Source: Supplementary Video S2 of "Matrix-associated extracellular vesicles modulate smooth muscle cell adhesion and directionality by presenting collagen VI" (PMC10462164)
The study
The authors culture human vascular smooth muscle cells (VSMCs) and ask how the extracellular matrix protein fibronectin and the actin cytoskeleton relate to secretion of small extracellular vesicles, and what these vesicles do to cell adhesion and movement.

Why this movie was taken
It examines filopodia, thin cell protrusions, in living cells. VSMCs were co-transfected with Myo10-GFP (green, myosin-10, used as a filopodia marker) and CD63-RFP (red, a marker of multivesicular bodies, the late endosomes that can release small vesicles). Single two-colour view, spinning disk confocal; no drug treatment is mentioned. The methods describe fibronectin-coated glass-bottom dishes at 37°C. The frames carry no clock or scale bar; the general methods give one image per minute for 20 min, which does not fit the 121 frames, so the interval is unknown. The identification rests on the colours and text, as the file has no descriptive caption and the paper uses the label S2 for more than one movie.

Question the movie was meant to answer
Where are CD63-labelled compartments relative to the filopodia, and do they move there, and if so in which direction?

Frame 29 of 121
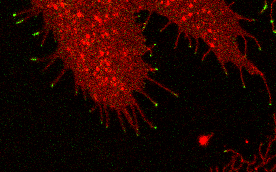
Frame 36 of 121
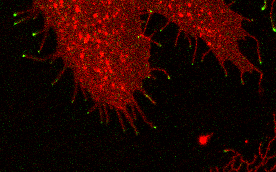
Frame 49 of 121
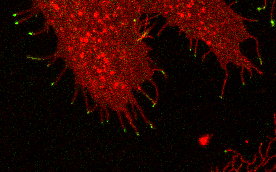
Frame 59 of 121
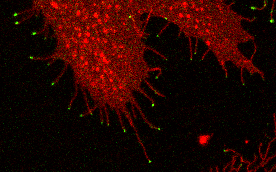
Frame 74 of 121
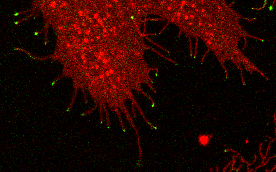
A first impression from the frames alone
A CD63 compartment waits at a filopodial base, then enters quickly and disappears before reaching the cap. The frames show a bright CD63 spot reaching the base by about 46, still there at 49-52, then on the shaft at 55 and gone by 59; the notes place the move at 53-56 and the loss at 57. The tip hardly moves, so growth does not carry the spot. Inference: the wait followed by a fast move suggests a gate at the base, such as capture by actin, a handover from microtubule to actin motors, or entry of a microtubule into the shaft. The loop's tip contact opens in the same interval, so a change in tension or adhesion could be linked, but one case cannot show this. One-frame loss could be fusion, return or defocus.

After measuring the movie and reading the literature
Vesicle compartment pauses, enters filopodium, vanishes short of tip
One bright CD63 compartment sat for eight frames at the root of a thin cell protrusion, moved about a third of the way along it in three frames and then disappeared; the paper prints this run as transport to the tip, but the compartment is not seen to arrive there.

What cannot be settled comes first: with one plane, no cytoskeletal label, no fusion reporter and no reliable clock, neither a gate at the filopodial base nor the fate of the compartment can be tested here. What follows rests on 1 event in 1 movie.

The event is real. A bright CD63 spot comes from inside the larger lobe in frames 44-46, sits at the root of the straighter filopodium in 46-53 (within 1.12 px of its mean), then moves outward in 54, 55 and 56 by 2.2, 3.3 and 2.7 px. The Myo10 tip hardly moves, so growth does not carry it. When last seen it is still 15.6 px from the tip, having covered about a third of the distance. In 57 its excess falls from 92 to 9, inside the spot-free range of the same shaft. Drift, bleaching, duplicate frames and field-wide focus loss do not explain this.

The proposed gate is untested. The spot reaches the root as fast as it leaves, and pauses this still are common: 43-50% of 8-frame windows of bright body spots, and 34/68 to 40/111 near the margin. Against that reading, those windows come from longer-lived tracks, and the full sequence fast, still, fast appears in only 3-4 windows. The other candidate, frames 15-27, pauses on a shaft without a clear base wait, so the pattern holds in 1 of 2. Tip contact opens one frame before exit; one coincidence is no link. I favour stop-and-go transport at about 55%.

The loss is open too. A dimmer spot is back at nearly the same place in 61-63 (excess 33-47); a neighbouring shaft reaches 33 in 1 of 56 frames. Later peaks on the same shaft come with a crossing filopodium or a shifted shaft. Return and re-entry, partial defocus or a second compartment all fit; fusion is not shown.

The paper already prints the main step. Figure 2F marks this compartment, and its two panels match frames 53 and 56 by eye. The text says toward the tip and the legend 'to the filopodia tip'. The movie supports outward movement, but this compartment is not seen at the tip and is gone in the frame after the second panel. The authors also report no pHluorin bursts in filopodia. The printed seconds look like playback time (inference). Fig S2 adds no Myo10/CD63 data.

Nearest related work puts exosome markers at filopodial bases and tips (PMC12803517) and MVBs docking at protrusions (PMC7190671). What is left is an unreported pause and loss, n=1, and a caution on Figure 2F.

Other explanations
1) Gate at the base (actin capture, motor handover, microtubule entry), about 25%. For: dwell at the margin, directed entry, rare full sequence, tip contact opening one frame before. Against: n=1, dwell stillness ordinary; no cytoskeletal label.
2) Object outside the shaft (crossing process, on top of the cell), about 12%. It comes from inside and follows the shaft; no z-stack to exclude it.
3) Margin retraction leaving the spot on the shaft, about 8%. The edge reshapes in 51-56, but the spot itself moves 8.2 px with the tip still.
The one-frame loss is a separate question: quick return to the body about 35% (weak base peak at 60, then shaft spot at 61-63, fits a second excursion); local out-of-plane movement with partial return about 35% (same place at 61-63; against, shaft in focus); fusion or dispersal about 20% (no fusion readout; authors saw no pHluorin bursts in filopodia); other 10%. The 61-63 spot may be another compartment.

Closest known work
Nearest: PMC10462164 (source, opened by keyword, Fig 2F viewed): same event, outward run shown; left as new are only the wait, the loss one frame later and the 61-63 spot. PMC12483517 (eLife version, opened by keyword): same claim; says further studies are needed on the filopodial contribution. PMC12803517 (opened by keyword): CD63 at filopodial tips in HT1080; GFP-Rab27b at bases (63%) and tips (37%) of neuronal filopodia; MVE fusion imaging; no single wait-then-entry track in the passages read. PMC7190671 (opened by keyword): CD63-mScarlet MVB trafficking and docking to protrusions, then fusion, in HT1080. Not opened, search hits only: PMC2533098 (myosin-Vb as tether of peripheral endosomes), PMC5411814 (kinesin cargo entering dendritic spines on microtubules).

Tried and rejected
Drift, duplicate frames, bleaching and field-wide defocus: rejected. Tip growth carrying the spot: rejected, tip still. Automatic search for shaft spots: 372 peaks, mixed with crossings, lobe tip and noise, so not used as a count; it recovers this spot in 56 (peak 186). Shaft peaks at 79-84: crossing filopodium, not counted as a return. Crossing at (145,120), frames 102-111, judged overlap. Lobe-tip spot near (262,74): not a clear filopodial entry. First dwell comparison (integer positions, 53% within 1.5 px) replaced by a check.

